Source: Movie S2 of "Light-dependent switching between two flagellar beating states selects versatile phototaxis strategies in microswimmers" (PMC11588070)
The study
The authors combine imaging of the single-celled alga-like flagellate Euglena gracilis with biophysical modelling to ask how a cell's swimming response to light depends on light intensity. They film populations and single cells under weak or strong directional light.

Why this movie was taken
It is the population recording for the weak-light condition; a separate movie covers strong light. Cells were kept in the dark for 24 h beforehand. A weak white light (below 50 lx) is applied from the side of the observation chamber, with background near 0 lx; the printed arrow marks its direction, from the top of the image downwards. Imaging is bright field under red light, which does not itself cause responses. There is one greyscale panel and no fluorescent marker. Cells are ellipsoidal, about 50 µm long and 10 µm wide, and swim freely. The movie plays at real time; no clock is printed and the exact duration is not stated. Scale bar 100 µm.

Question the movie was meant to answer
How do individual cells swim, and how does the distribution of the population in the field behave over time, under weak light from one side?

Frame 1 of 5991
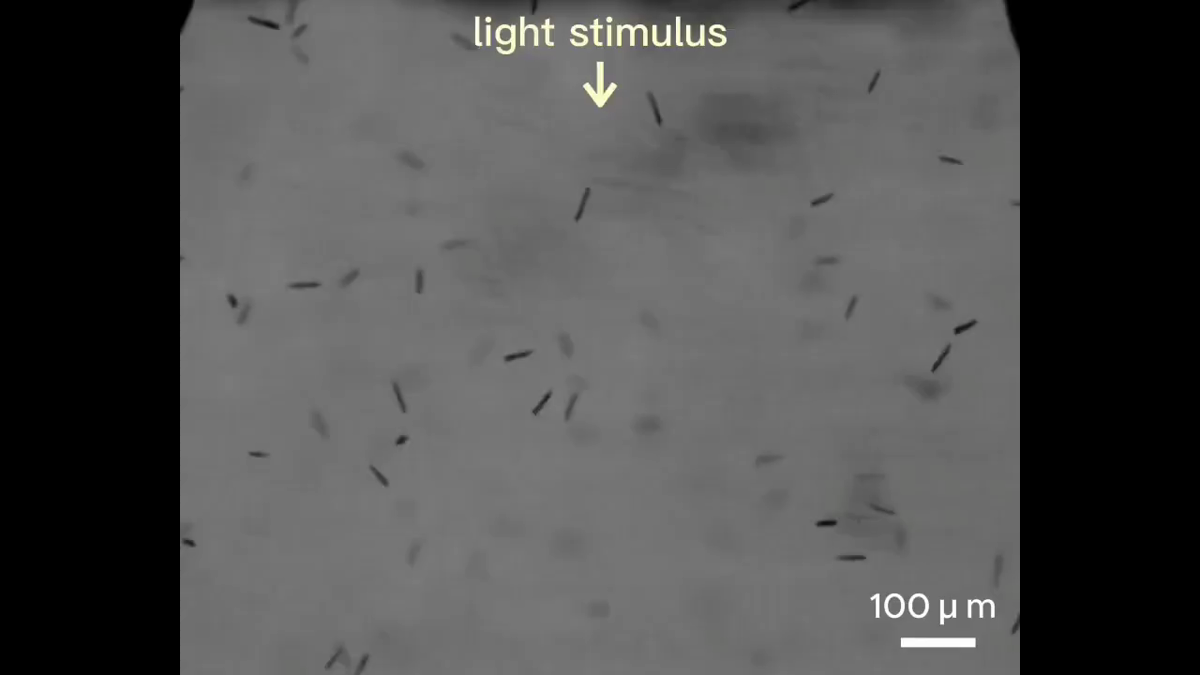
These are *Euglena gracilis* cells, each a free swimmer that has to sense light direction and steer with a single body. From other work, one long flagellum emerging at the anterior end pulls the cell forward while the cell rolls about its long axis, tracing a helix. A photoreceptor containing photoactivated adenylyl cyclases lies at the flagellar base, beside a pigmented eyespot. As the cell rolls, side light reaches the receptor unevenly, and the resulting periodic signal, probably through cAMP, alters the flagellar beat and turns the cell. *Euglena* commonly swims toward weak light and away from strong light. This experiment asks what dark-kept cells do under weak light from one side: whether they steer individually, and whether that redistributes the population.

At this point the population looks dispersed and unaligned. Slender cells lie along, across and oblique to the light axis, with no obvious crowding toward or away from the source. Most are extended rather than rounded up, consistent with a swimming form; the short, dark profiles are probably cells tilted toward the viewer, and the blurred ones occupy other depths, so the cells are spread in three dimensions. The flagella are not resolved, and one frame cannot reveal which end leads, how fast cells swim, or whether a response has begun.

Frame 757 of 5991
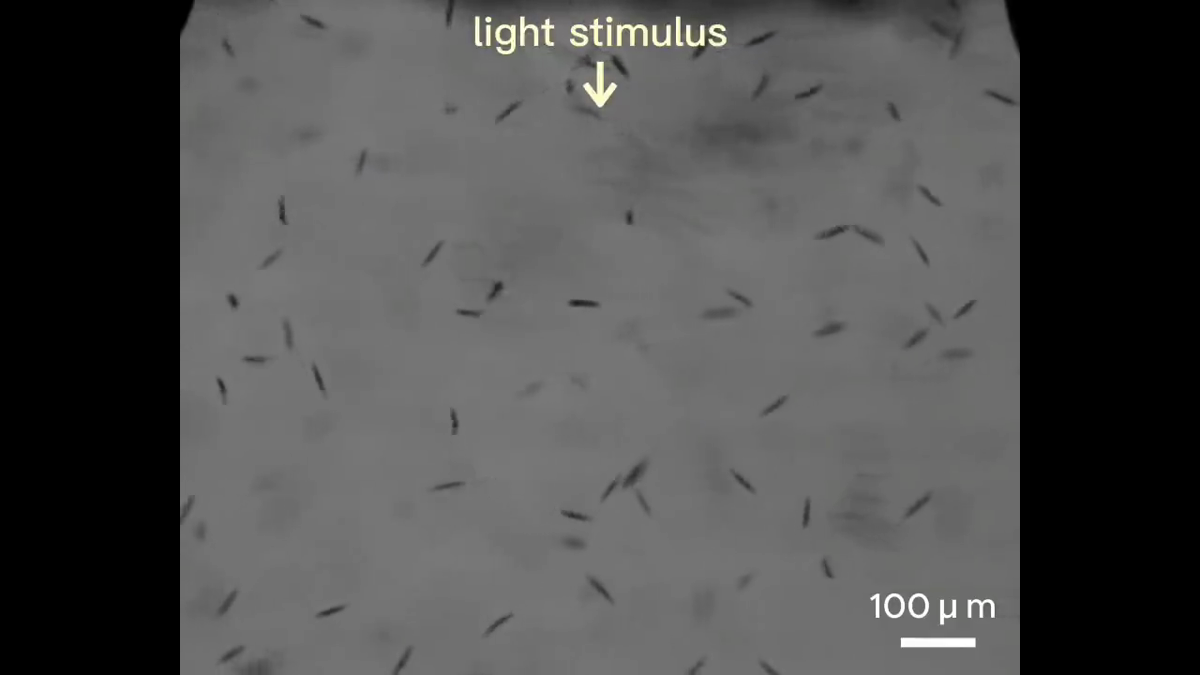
The cells are swimming freely and already show a weak lean toward the light, although nothing has yet sorted into a visible gradient. Swimmers that can be followed advance about 60 µm, just over a body length, every ten frames, along straight or gently curving paths. About 61% of these swimmers have a component toward the source. They are not aligned with the beam: headings cover every direction, with straight away from the light the rarest. Cells going toward and away swim equally fast, so a current along the beam is not carrying them. This is what photoreceptor signals would produce if they biased heading without locking cells onto the axis.

The number in focus rises early, from about 35 to about 50, and then holds. Cells entering from the sides or from other depths must supply it, since division is far too slow. Near-light and far regions stay about equally occupied, apart from a very slight darkening at the chamber edge next to the source. One short, dark body on one flank keeps both its place and its orientation while cells swim past. It is probably an attached or dead cell, or debris, so it qualifies my earlier reading of short profiles as tilted swimmers.

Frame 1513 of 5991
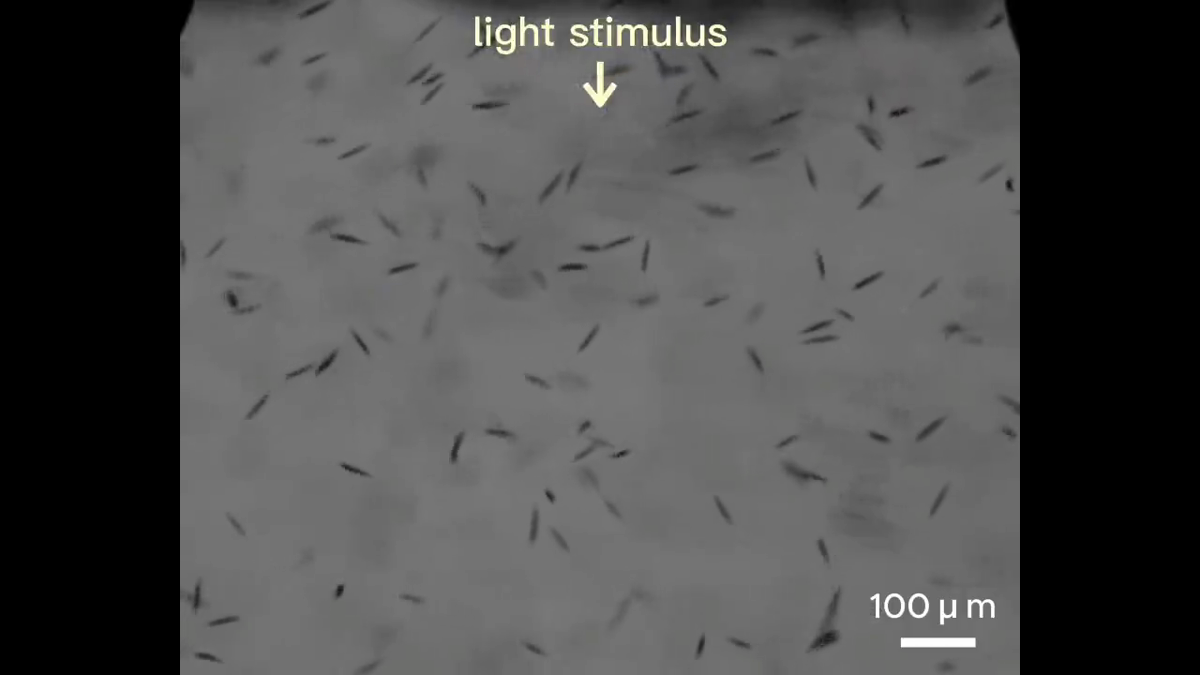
The population is growing and its lean toward the light is now clear. Cells in focus rise by about two-thirds, from roughly 53 to 89, with the largest step in the second half of the interval. This is too fast for division, so swimmers are arriving from outside the field or from other depths faster than they leave.

About 65% of the cells that can be followed have a component toward the source. Among those swimming crosswise, about two in three curve slowly toward the light rather than away. That is direct, if weak, evidence of steering: the photoreceptor signal probably biases gradual turns within wandering, helical paths, while many bodies still lie oblique or crosswise.

The consequence begins to show at the chamber edge next to the source. A dark, blurred band there deepens by more than a tenth while midfield hardly dims, as expected if cells collect out of focus at the near wall. In-focus cells also become more numerous in the part nearer the light. Together these make positive phototaxis the best explanation, although local groups keep forming and dispersing. The short, dark body on one flank still has not moved.

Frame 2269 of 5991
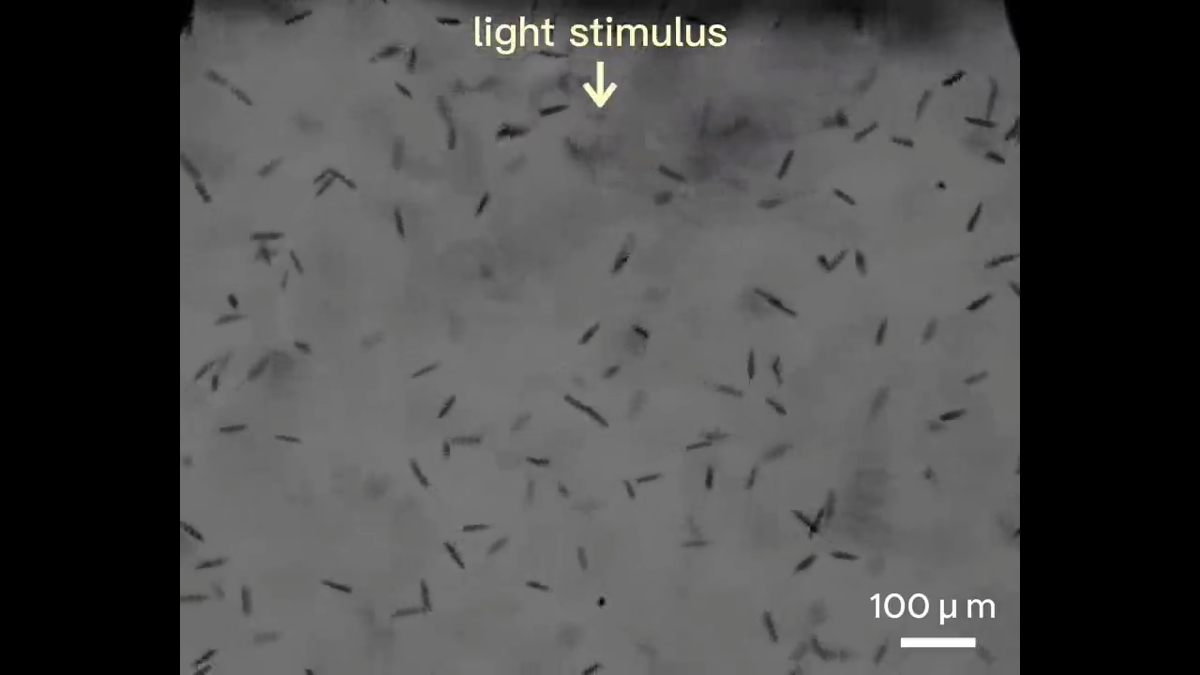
The population keeps gaining swimmers, and the accumulation at the lit edge deepens. Numbers in focus stay near 90-95 for the first half, climb to about 120, then fall back to about 107, three times the starting density. Arrivals therefore outpace departures, but in surges.

The fuller near-light half evens out by the end among sharply focused cells. That does not mean phototaxis has failed, because the gathering lies mainly out of focus against the chamber edge nearest the source. The dark band there loses nearly a further fifth of its transmitted light and flickers more as bodies move through it, while midfield dims only slightly. It is thicker on one flank, and swimmers in the field lean toward that flank as well as toward the light, so cells probably approach obliquely.

About 62% of the cells that can be followed have a component toward the source, and bodies point in many directions. Photoreceptor-driven steering is therefore real but weak per cell, with its effect adding up over many cells and many body lengths. The V- and T-shaped pairs are probably swimmers crossing or overlapping at different depths rather than dividing cells. The short body on one flank remains fixed.

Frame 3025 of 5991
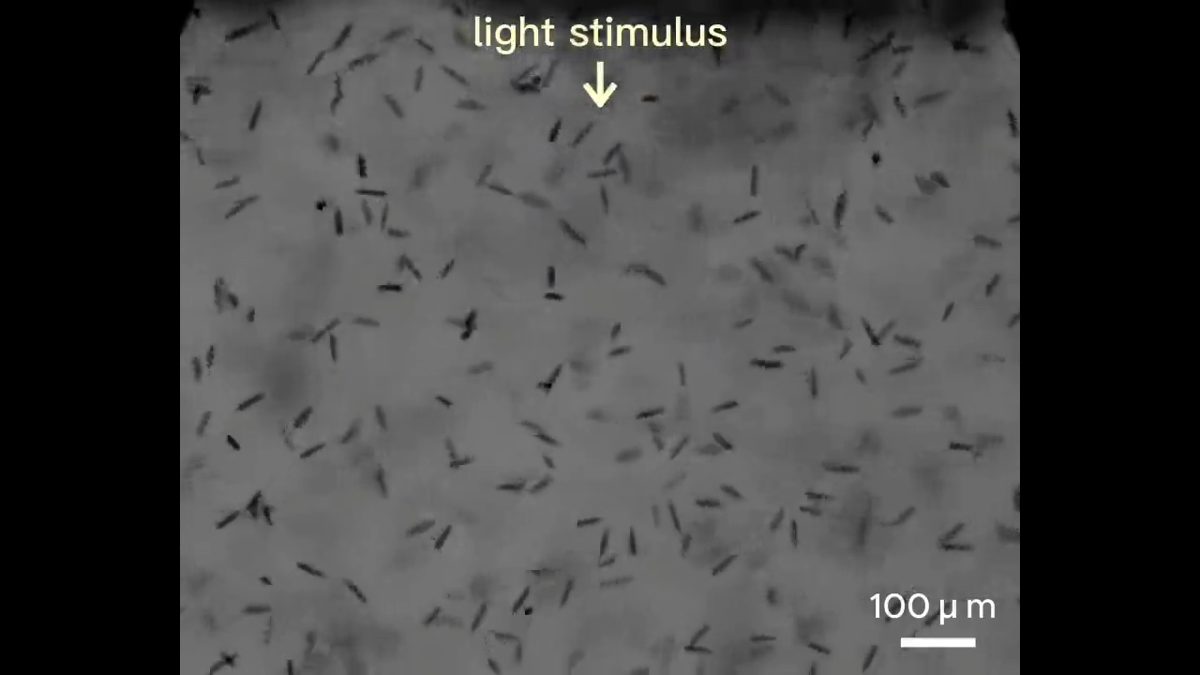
The population is filling steadily under a persistent inflow. Numbers in focus climb through the whole interval, from about 107 to 162, leaving half as many cells again as at the start. This revises my view that the growth comes in surges. Blurred cells remain plentiful while sharp ones increase, so a shift into focus alone is a weaker explanation than net entry.

Attraction by weak light is the likeliest driver. About 62% of the swimmers that can be followed have a component toward the source, crosswise swimmers tend to curve toward it, and the blurred dark band at the lit edge deepens again to little more than half its starting brightness. Midfield dims by only a few percent. Cells are therefore packing at the wall nearest the source, even though the in-focus cells farther out end evenly spread between near and far parts. A dark control would still be needed to exclude wall-seeking alone.

Headings stay mixed, so photoreceptor signals bias turns rather than locking cells onto the beam. Dense knots in the near-light half loosen quickly, suggesting crossing or overlapping swimmers rather than adhesion. Bodies stay slender, consistent with continued flagellar swimming.

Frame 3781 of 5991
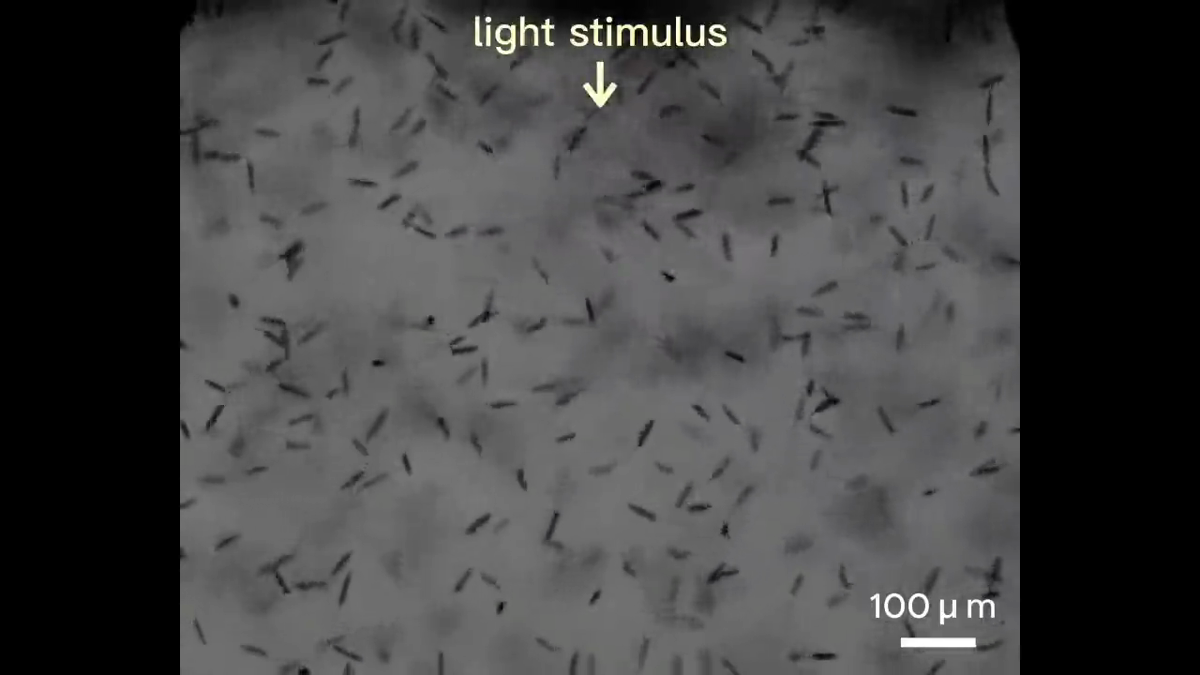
The in-focus population holds near its recent high, about 160 cells, while the crowd at the lit side broadens. Swimmers leave the focal depth almost as fast as they arrive, and clusters and gaps form and vanish within the interval.

The inflow toward the light has not stopped. About 60% of the cells that can be followed still have a component toward the source. The dark band at the lit edge now changes little at the wall itself, but its blurred inner margin spreads farther into the field, and the strip about 100-150 µm from the edge darkens more than midfield. A growing crowd above or below focus explains this. One faint shadow beside the beam axis is different: it has kept its place and its streaked outline since the first frame, so it is probably a mark on the chamber, with cells passing over it.

Slender bodies still point in mixed directions, so photoreceptor-driven steering shifts the average heading without holding cells on the beam. The short body on one flank stays put while swimmers pass it, supporting the view that it is stuck.

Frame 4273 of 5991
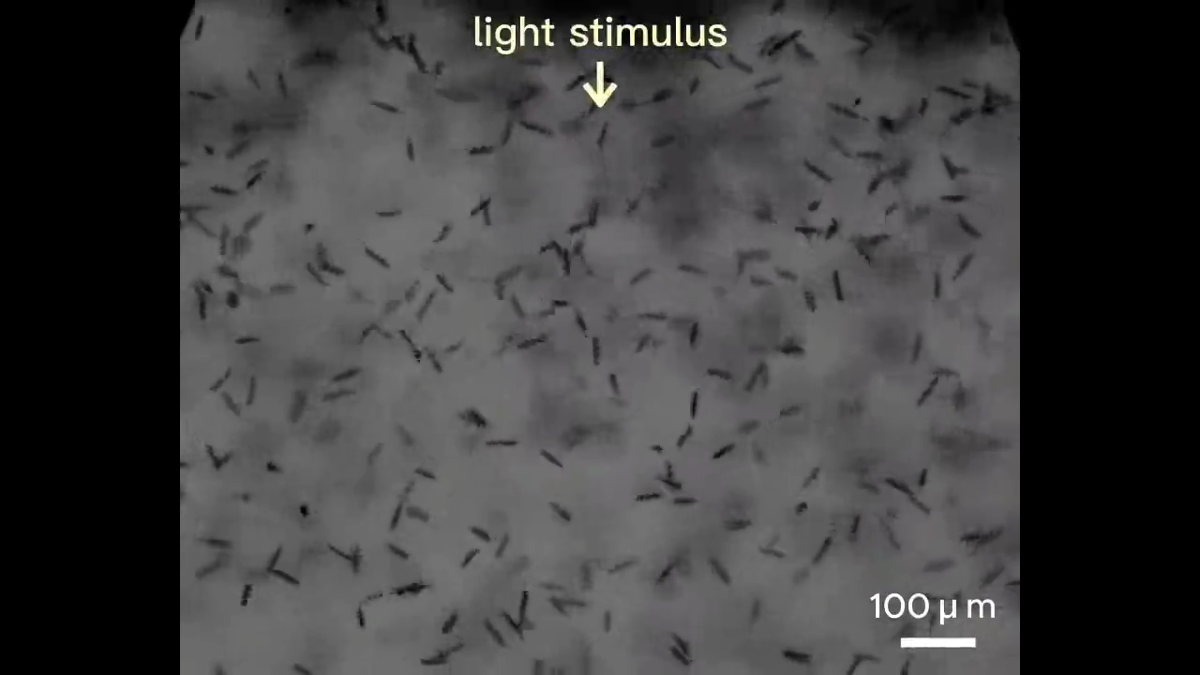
The population is still gaining slowly rather than sitting in balance: cells in focus rise by about a tenth, from roughly 163 to 180, while nearly every swimmer is replaced or moves. About 60% of those that can be followed have a component toward the light. The part of the field nearer the source is somewhat fuller than the far part, and a late group gathers on one flank of the lit half.

The blurred crowd along the lit edge stays deep, and the strip just inside it darkens further while the middle of the field dims less. Cells are therefore gathering on the lit side mostly outside the focal plane, which is phototactic accumulation even though in-focus groups come and go. The shadow beside the beam axis is a mixture: a fixed chamber mark keeps its place, while changing outlines over it are probably out-of-focus cells.

Slender bodies still point in all directions, so eyespot-guided steering is not producing shared alignment. Continued motion also argues against light simply stopping the flagella here. The short body on one flank remains put.

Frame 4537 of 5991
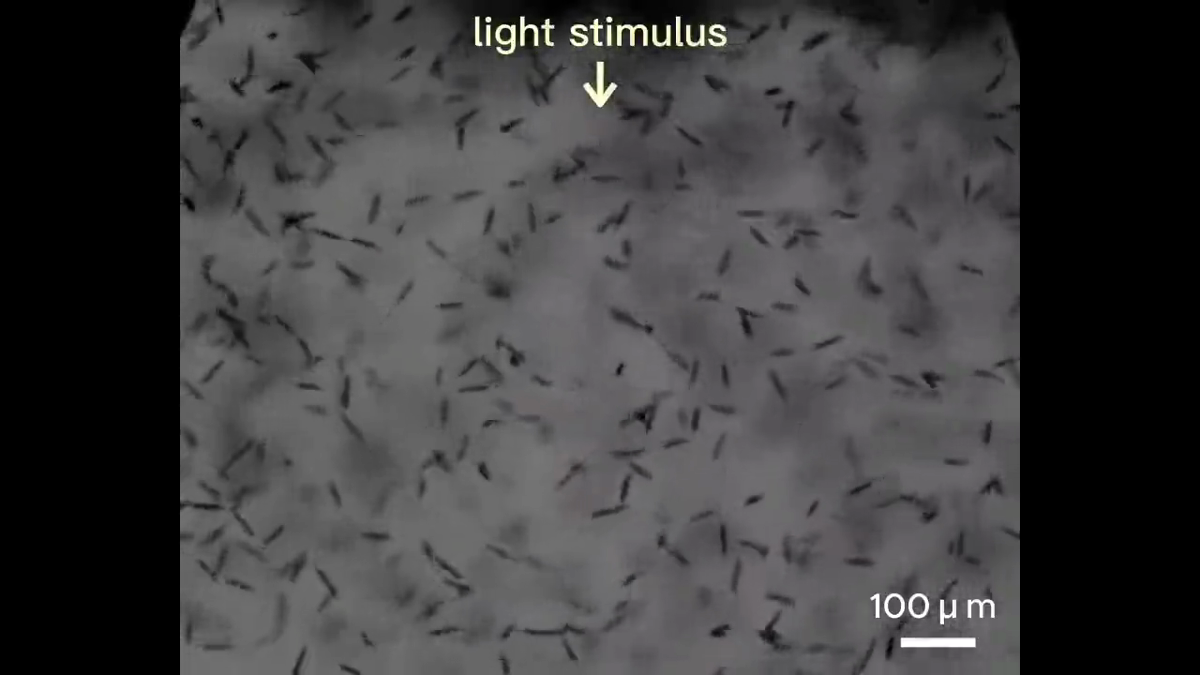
The population draws in more swimmers after a brief lull: cells in focus go from about 180 to 200, most of the gain arriving by the middle of the interval and again at the end. Lateral arrivals and movement up or down into focus probably both contribute.

The gain falls mainly in the part of the field nearer the light, which becomes clearly fuller than the far part, with the densest in-focus groups now on the flank opposite the thickest part of the edge band. The dark band at the lit edge stays as deep as before. Positive phototaxis would give this pattern, although the heading bias is weaker here, about 55% toward the source, and no longer clearly different from even. Slender bodies keep mixed headings, and a radial arrangement of cells in the lit half appears briefly and is then gone, more like chance crossing than attachment.

The shadow beside the beam axis grows paler and more spread out, as out-of-focus cells disperse from over the fixed mark beneath. The short body on one flank is crowded by passing swimmers but stays exactly where it was.

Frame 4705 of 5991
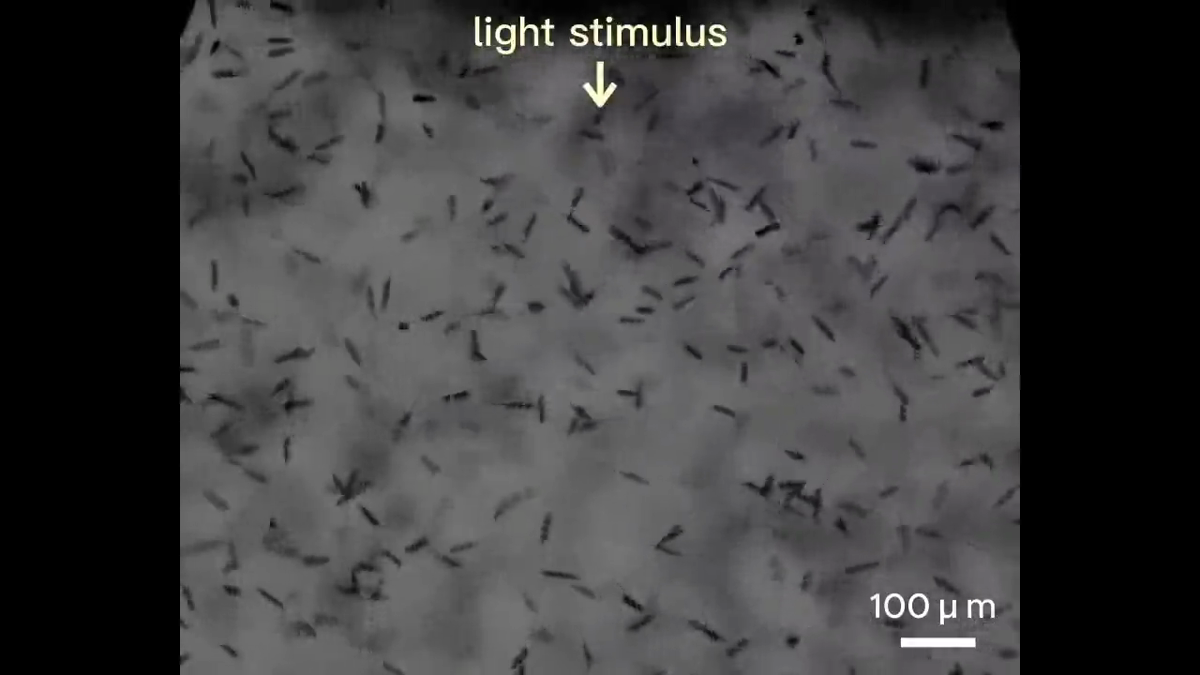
The population gives back most of its recent gain: cells in focus slip from about 200 to 186 as the crowd on one flank of the lit half breaks up during the first half of the interval. By the end, short-lived groups lie near the beam axis and on the opposite, far side. Such quick turnover suggests crossing paths rather than adhesion.

This loosening is in the in-focus layer only. The blurred crowd at the lit edge keeps its depth, so the cells gathered nearest the source have not dispersed, and the nearer part of the field remains slightly fuller than the far part. About 54% of the swimmers that can be followed have a component toward the light, a smaller lean than earlier. Heavy overlap makes direction harder to follow in so dense a field, so I cannot say whether steering has weakened.

Bodies are mostly slender with mixed headings, so the flagella are probably still driving motile cells. The few curved profiles could be bending cells or overlapping swimmers. The shadow beside the beam axis darkens again, probably as cells return over the fixed mark there.

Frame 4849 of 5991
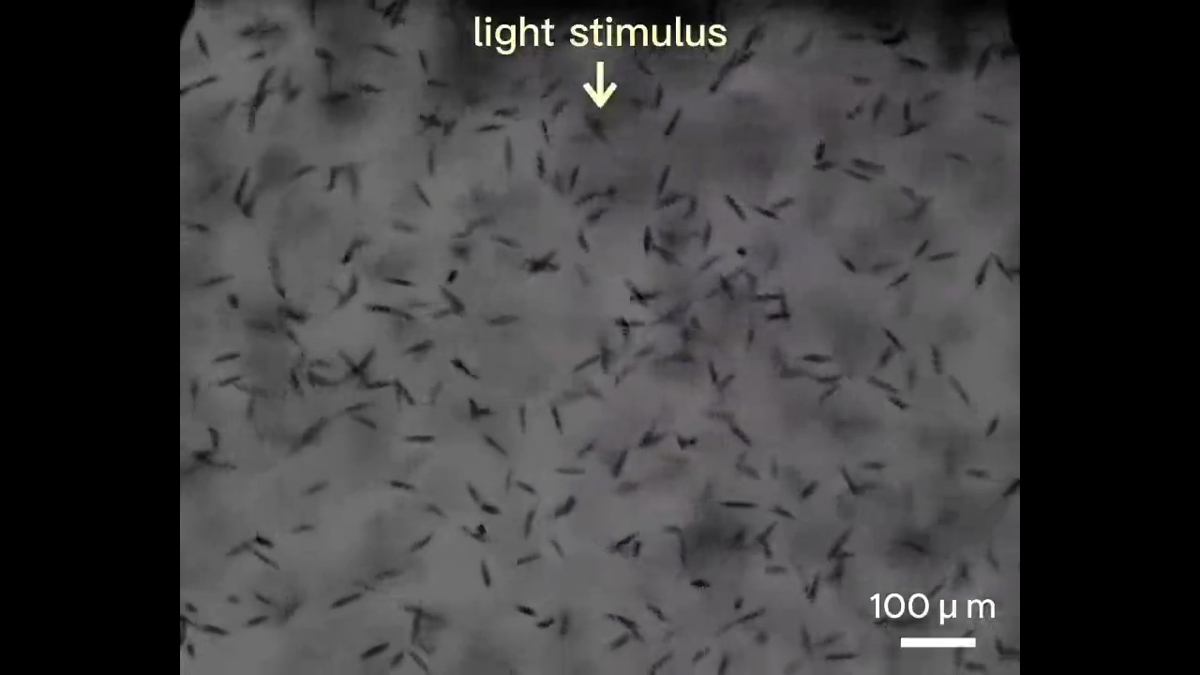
The population gains swimmers again: cells in focus change little at first, then build through the second half of the interval from about 186 to 205. Out-of-focus shadows remain plentiful and new ones darken on the far side, so cells are probably entering from outside the field as well as moving into focus.

This influx fills midfield and the far part rather than the lit part, so the in-focus cells end evenly spread along the beam, with the densest group around midfield close to the axis. The deep, blurred crowd at the lit edge persists through it. New arrivals in the far half still fit phototaxis if they come from farther down the chamber: about 58% of swimmers that can be followed have a component toward the source.

Slender bodies keep mixed headings, consistent with photoreceptor signals biasing turns on wandering paths. V- and star-shaped groupings do not last, again suggesting crossings. The short body on one flank is still in its old place and orientation.

